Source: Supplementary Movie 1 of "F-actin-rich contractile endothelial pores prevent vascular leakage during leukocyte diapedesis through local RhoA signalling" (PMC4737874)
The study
The authors use cultured human umbilical vein endothelial cells (HUVECs), and mice, to examine how the endothelial barrier behaves while leukocytes cross it, and what endothelial RhoA and F-actin do in this process.

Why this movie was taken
It is part of the live measurement of RhoA activity. HUVECs, treated overnight with TNF-α, express the DORA RhoA FRET biosensor; human neutrophils, which do not carry the sensor, are perfused over them under flow (0.8 dyne per cm2). Top row: Venus/Cer3 ratio (labelled YFP/CFP; colour bar 1.15 to 1.95, blue/violet = low, red/white = high RhoA activity). Middle: merge of ratio and DIC. Bottom: DIC. Right column: zoom of the white box on the left. Only cells expressing the sensor appear in the ratio image. Wide-field, 40x objective, both emissions recorded simultaneously, one frame every 4 s for about 6 min; printed clock 05:40 to 11:32 min. No scale bar in the frames.

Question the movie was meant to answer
Does RhoA activity in the endothelial cell change while neutrophils interact with or cross the endothelium, and if so, when and where?

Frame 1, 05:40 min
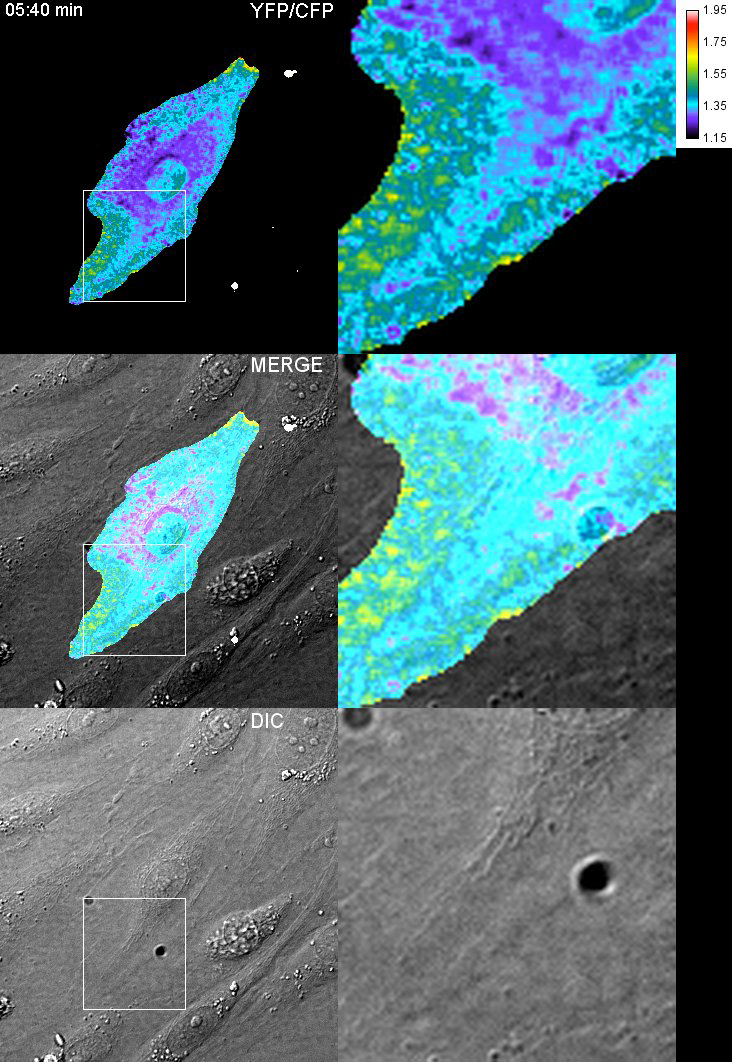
The system is a TNF-α-inflamed endothelial monolayer under flow. Overnight TNF-α makes HUVECs display E-selectin, ICAM-1 and VCAM-1, so perfused neutrophils can roll, arrest, crawl and cross, usually at cell junctions. The endothelium must open a passage yet limit leakage. RhoA is a candidate regulator because active, GTP-bound RhoA drives actomyosin contraction through ROCK and actin assembly through formins. That force could pull junctions apart or tighten a pore around the leukocyte. The DORA ratio reports local RhoA activation, and the unlabelled neutrophils contribute no sensor signal, so the movie can ask whether activity rises before, during or after crossing, and where.

At present RhoA looks mostly quiet. One spread, elongated HUVEC carries the readable sensor, within a layer whose other cells appear only in DIC. Its ratio is lowest around the nucleus and moderately higher toward the periphery, especially along the concave flank of the boxed tail, suggesting modest basal activity there, perhaps from edge tension. The highest values hug the tips and rim, where thin cytoplasm makes the ratio less reliable. No neutrophil is clearly crossing; the small dark round body over the boxed region could be an out-of-focus leukocyte or debris, and no RhoA rise surrounds it. This is the baseline.

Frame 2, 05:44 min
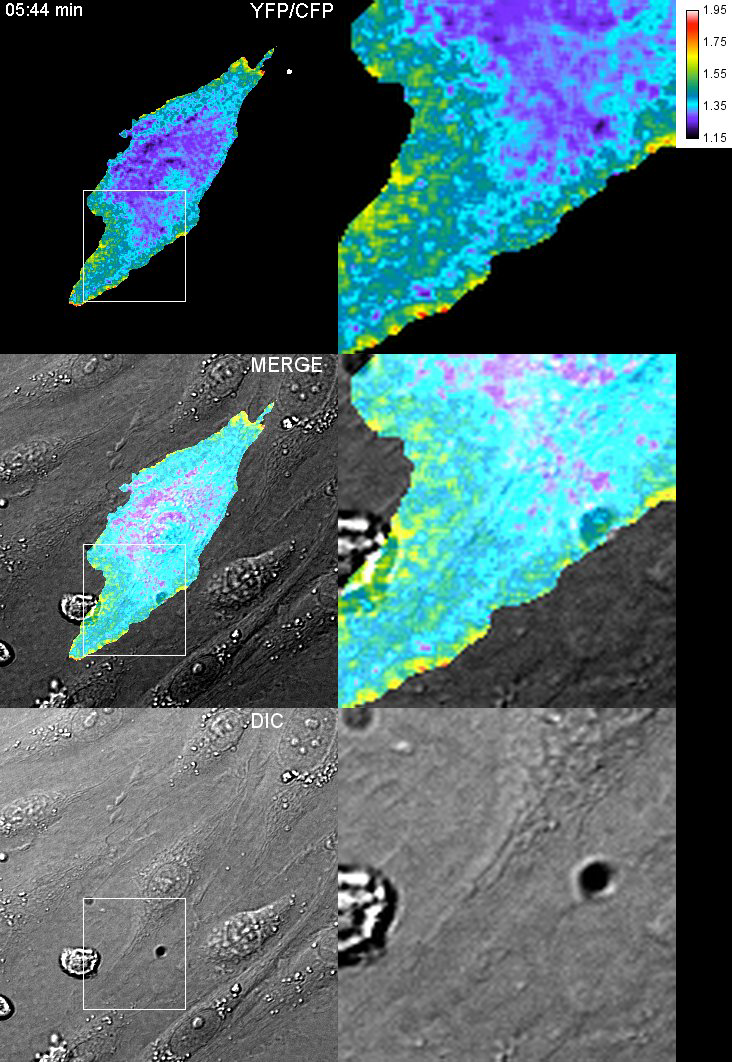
A neutrophil has arrived at the endothelium. Within this 4 s interval, a round, highly refractile cell appears against the concave flank of the sensor-bearing HUVEC, overlapping its margin, and another sits nearby at the field edge. Their round shape fits leukocytes still on the apical surface, delivered by flow and rolling or newly captured, probably through E-selectin and then integrin binding to ICAM-1. Nothing yet shows spreading, crawling or crossing.

RhoA shows no convincing local response. The ratio is somewhat higher along the contacted flank, but that area was already elevated. It also rises along the opposite border and at the far tip, where no neutrophil touches. Such a rim-wide change in one frame more likely reflects a focus or mask shift than contact signalling, and no ring or focus of activity marks the neutrophil.

The small dark body has not moved and looks unlike these neutrophils, so it is probably debris rather than a leukocyte.

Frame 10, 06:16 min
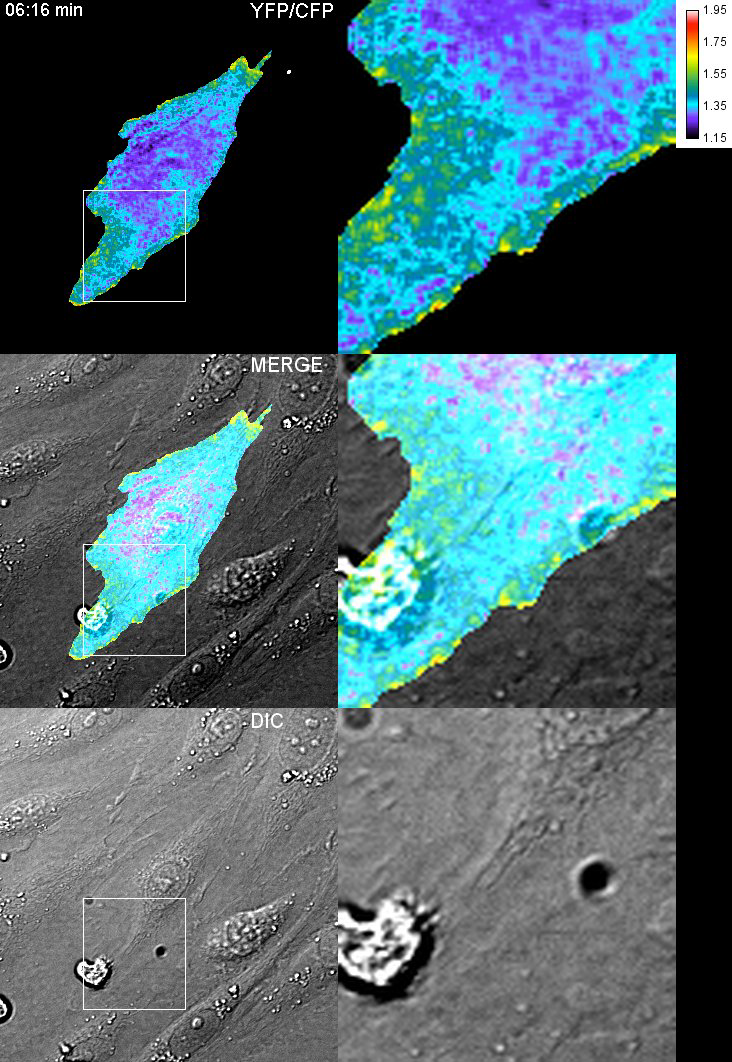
The neutrophil has gone from capture to firm adhesion and crawling. It holds its place against flow for the first seconds, round and refractile, then by about 06:00 pushes a ruffled protrusion onto the sensor-bearing HUVEC's tail. Its body follows, shifting about half a cell diameter onto the tail and becoming irregular, with small projections now directed toward the HUVEC's centre. This is probably β2-integrin binding to ICAM-1, with chemokine-driven actin assembly at the neutrophil's front. The body is still bright and sharply rimmed, so it is most likely still on the apical surface, probing near the cell margin; no part has clearly passed beneath.

Endothelial RhoA does not rise in response. The ratio beneath and around the neutrophil forms no ring or hotspot. The flank's higher values instead drift down, from about 1.50 to 1.44, with smaller falls in the rest of the tail, while the cell body away from the neutrophil stays level. The decline spreads along the whole tail, so it does not map the contact; tail tension relaxing, a settling sensor reading or a faint effect of adhesion are all possible. Adhesion and early crawling do not detectably activate RhoA here.

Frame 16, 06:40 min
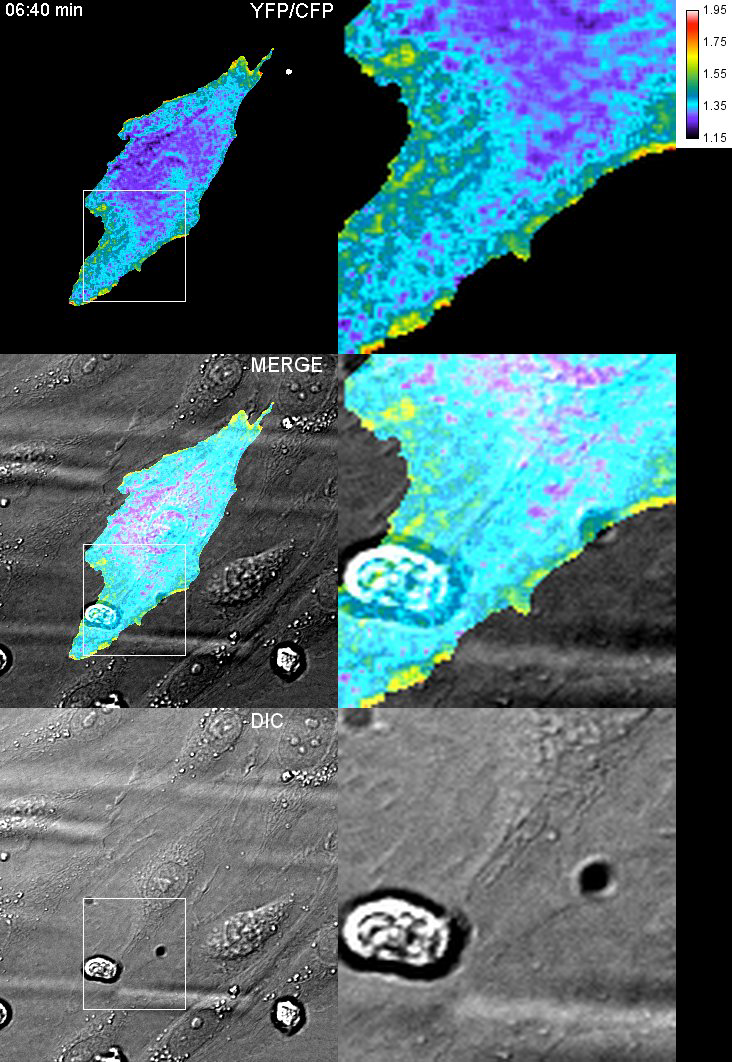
The neutrophil is still searching the apical surface and has not begun to cross. Until about 06:28 its ruffled front keeps extending over the HUVEC's tail and the body elongates behind it. It then withdraws most of these projections and by 06:36 becomes a smooth, compact oval, advancing only slightly and keeping a small protrusion at its inner end. Probably its actin-driven front collapsed while integrin bonds held it against flow. It remains strongly refractile with a complete sharp rim, and no part has turned flat and dark as a cell beneath the endothelium would.

The supply of leukocytes is increasing: streaks at 06:36 and 06:40 are probably unbound cells sweeping past, and another neutrophil has appeared over a neighbouring HUVEC.

Endothelial RhoA stays near baseline. The flank keeps its moderate activity without a ring or focus at the neutrophil, and the bright rim patches flicker between frames away from it. Sustained adhesion and probing therefore still produce no detectable local activation.

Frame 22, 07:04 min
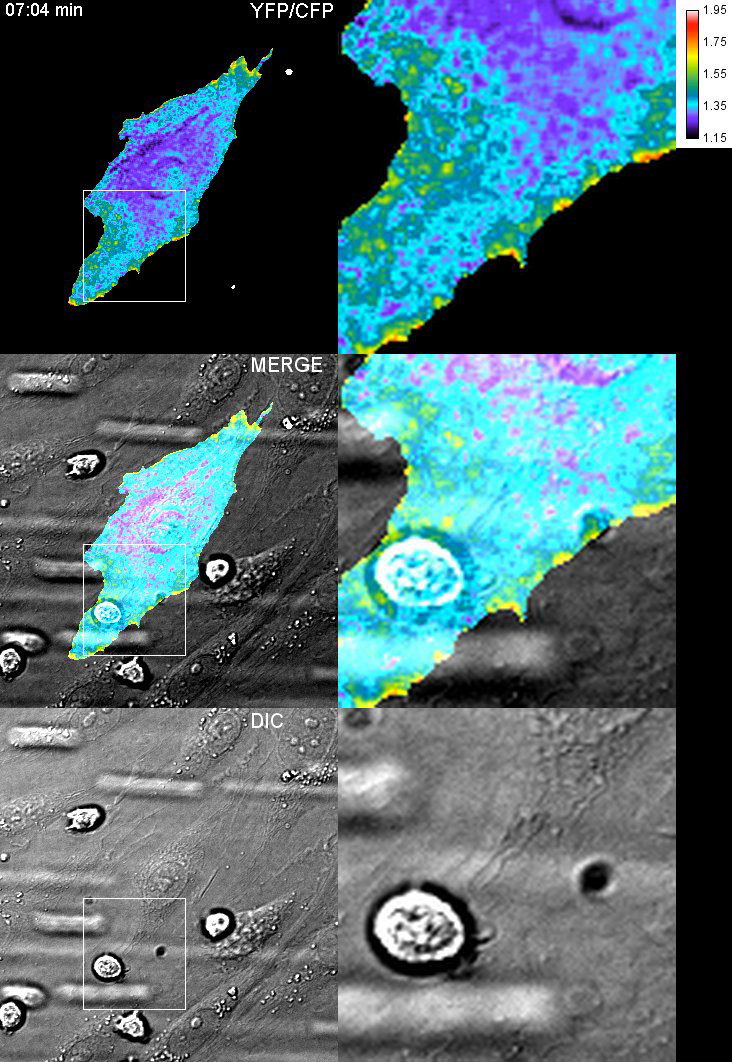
The neutrophil gathers itself into a compact, rounded cell on the HUVEC's tail and has still not begun to cross. Its rear pulls in while its front barely advances, so the oval becomes nearly round and now lies just inside the concave margin it had straddled. This fits myosin-driven rear retraction with the front held by integrins. A small pointed front gives way by 07:04 to a few fine, low-contrast projections on the downstream side, probably renewed probing of the endothelial surface. They could be a first flat extension beneath it, but the body stays fully refractile and sharply rimmed, so that is unproven.

Recruitment continues: other neutrophils settle on neighbouring HUVECs on either side of the sensor cell and stay put, while many unbound cells streak past.

RhoA remains at baseline. The flank's moderate activity continues beyond the neutrophil, with scattered flickering spots and no ring or focus. More than a minute of contact, including this rounding, has not detectably activated endothelial RhoA.

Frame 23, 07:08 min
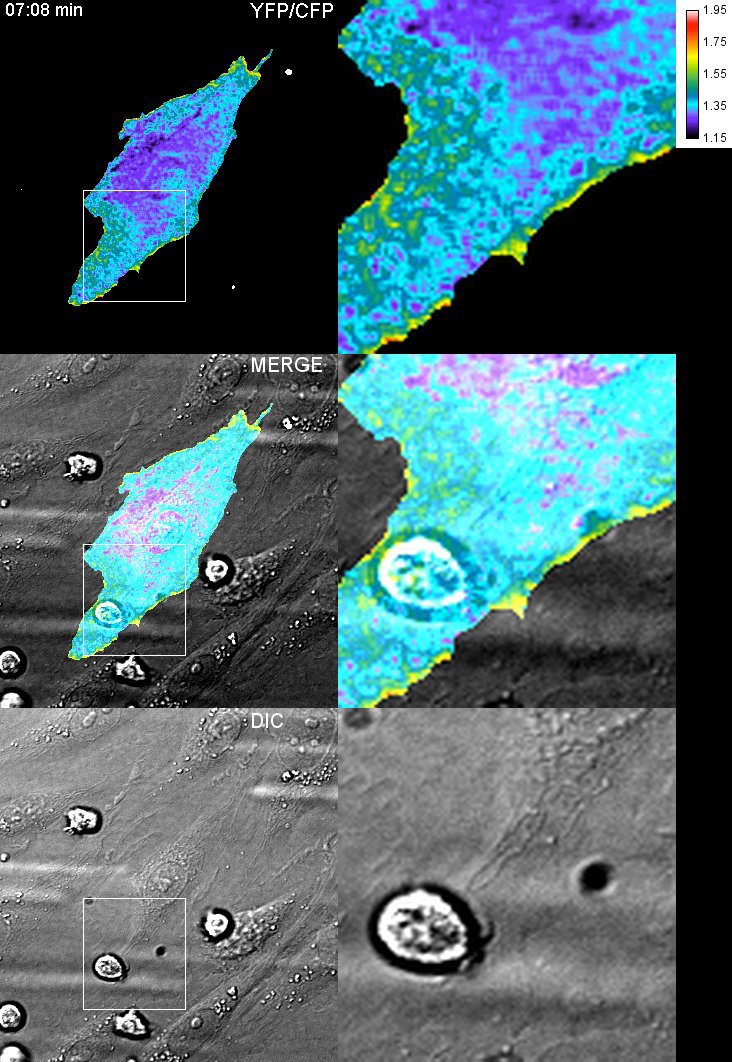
The neutrophil is beginning to polarise again but is not visibly crossing. Over these 4 s its body stays anchored on the HUVEC's tail while its downstream side tapers slightly toward the fine projections. These shorten and thicken into a small, dark-edged tuft against the body instead of spreading outward. This probably reflects actin-based probing of the endothelial surface at one fixed site. A first foot pushed into the HUVEC is possible, but the cell remains fully refractile with an unbroken rim, so nothing shows that any part lies beneath the endothelium.

Endothelial RhoA gives no local answer to this probing. Moderate activity along the concave flank looks a little more even, yet it extends well beyond the neutrophil, and no focus forms at the tuft. The change is within the frame-to-frame flicker.

The neutrophils on neighbouring HUVECs hold their positions against flow, so firm adhesion persists across the layer.

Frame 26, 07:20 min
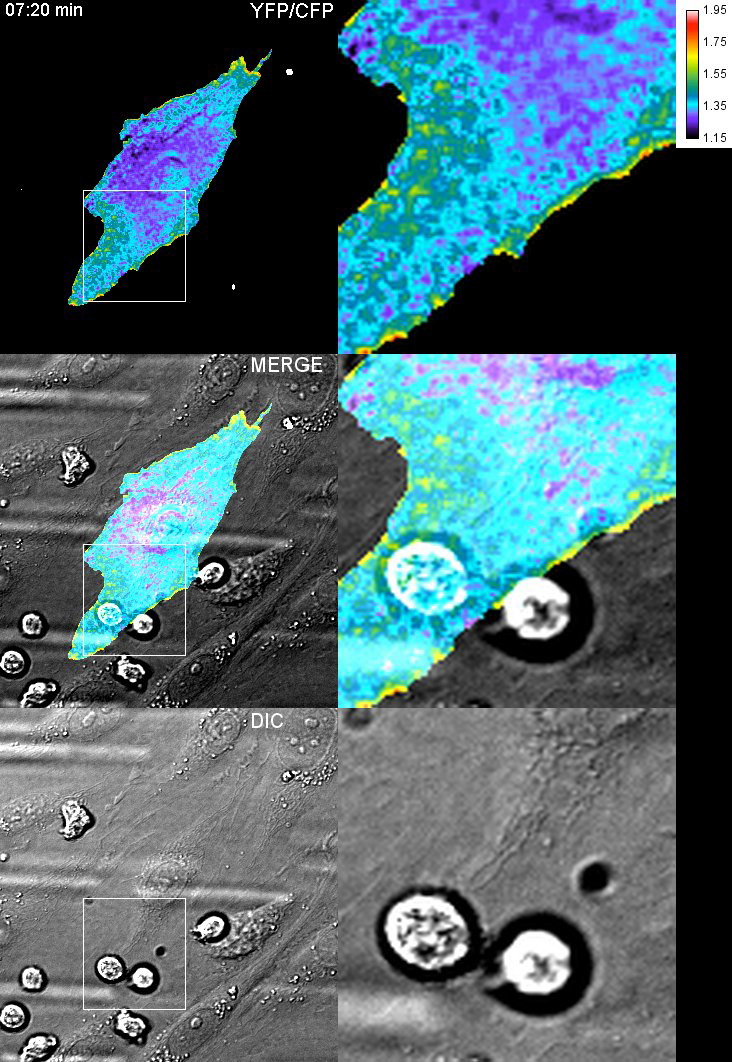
A second neutrophil has been captured beside the first, which is still attached to the HUVEC's tail and not visibly crossing. The newcomer appears between 07:16 and 07:20 at the opposite margin, touching or nearly touching the first neutrophil's downstream side. Its round, broadly shadowed body suggests it sits high above the endothelium, and a short point trailing upstream may be a membrane tether. The first neutrophil may have helped catch it, as L-selectin binding PSGL-1 can do, but endothelial E-selectin alone could suffice. More neutrophils arrive nearby in the same interval.

The first neutrophil's tuft persists at 07:12, then shrinks as the body rounds up. This weakens the idea that the tuft was a foot entering the HUVEC; a failed probe is more likely.

RhoA shows no ring or focus around either neutrophil, and the flank stays within its usual flicker. The sensor HUVEC's small marginal spur shortens where the newcomer lands, but the overlying cell may distort that edge optically, so retraction is unproven.

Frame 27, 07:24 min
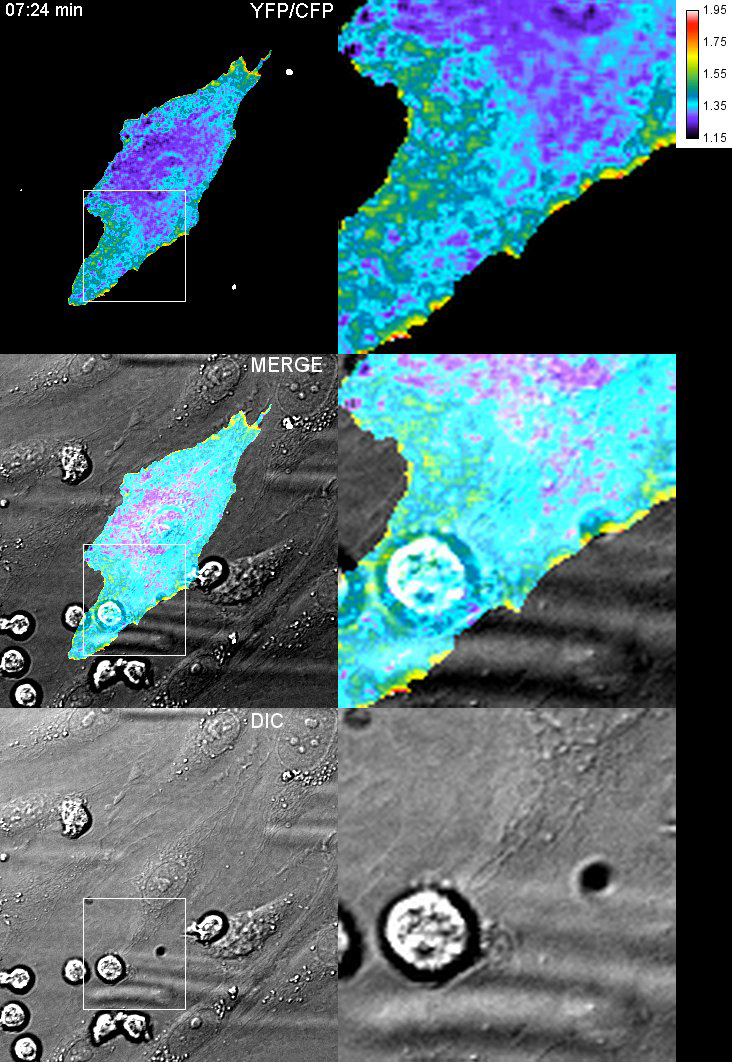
The newcomer's capture was only transient: within 4 s it has left the opposite margin, probably because its selectin bonds broke before integrins could secure it. The first neutrophil stays put on the HUVEC's tail, so its adhesion withstands flow. Another round neutrophil now sits just upstream at the concave margin, and more gather on neighbouring HUVECs.

With the newcomer gone, a small, flat, granular patch is visible against the first neutrophil's downstream side, where the tuft had been. It could be a renewed apical ruffle or the first thin foot entering the endothelium; its low contrast makes entry more plausible than before. The body remains round and fully refractile, so crossing is still unproven. My earlier "failed probe" reading was too firm, since the newcomer's shadow may have hidden this site.

Endothelial RhoA forms no ring or focus at the patch. Low and moderate values are intermixed there, and the flank's activity stays within its usual flicker. If entry is starting, no detectable RhoA rise precedes it.

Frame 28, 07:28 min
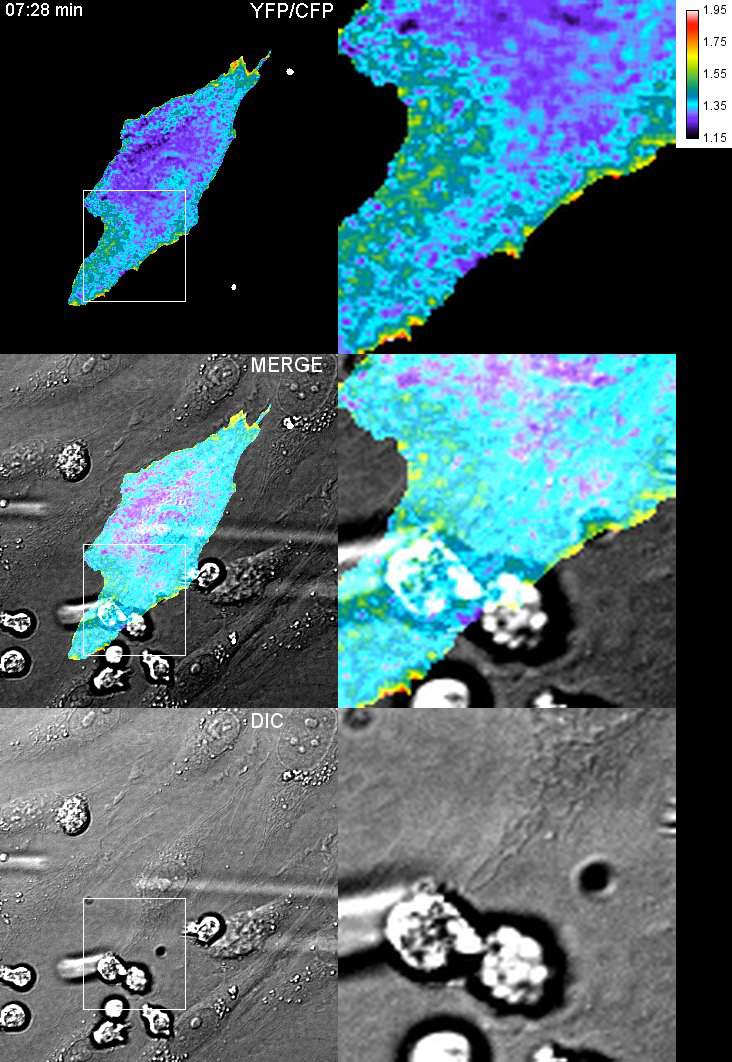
The first neutrophil stays anchored to the HUVEC's tail while a second is captured at its downstream side, over the opposite margin. A bright neck now joins the two, probably a short protrusion from the first cell or a contact between their surfaces, and the first neutrophil's outline has become less round. Neutrophil-neutrophil contact may have slowed the newcomer, although endothelial adhesion molecules could hold it alone. The neutrophil that sat upstream is no longer distinct; a streak occupies its place, so it may have detached or been overtaken by a passing cell. At 4 s spacing, it could even be the newcomer.

The newcomer covers the flat granular patch, so possible entry can be neither confirmed nor excluded. Both bodies remain strongly refractile, and neither is visibly crossing.

Endothelial RhoA forms no ring or focus. The flank keeps its moderate activity, while a tiny low-ratio spot appears at the margin beside the newcomer. The overlying cell could distort the ratio there, so local RhoA inactivation is unproven.

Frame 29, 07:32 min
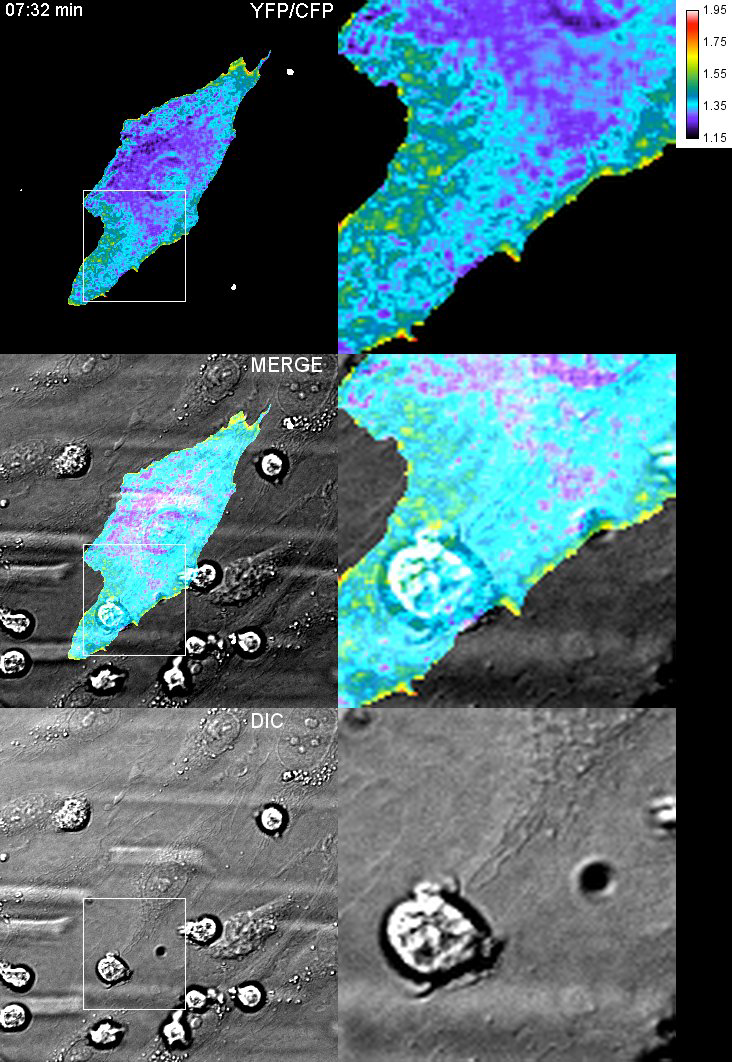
The first neutrophil holds its place on the HUVEC's tail while the second is lost to flow within 4 s, another capture that probably never progressed from selectin bonds to firm integrin adhesion. The bright neck disappears with it, so the contact between the two cells was weak and brief. The remaining neutrophil is round again, but keeps a small dark-edged tuft at its downstream side, near the opposite margin, and small ruffles elsewhere on its rim. It is probably still probing one site with actin-rich protrusions. A first foot entering there remains possible, but the body is fully refractile and no part is visibly beneath the endothelium.

The HUVEC's marginal spur is distinct again now that the newcomer has gone, which favours optical distortion over the retraction considered earlier.

Endothelial RhoA still forms no ring or focus. The concave flank reads slightly higher, but well beyond the neutrophil and within its usual flicker, and a few low-ratio pixels persist at the margin near the tuft.

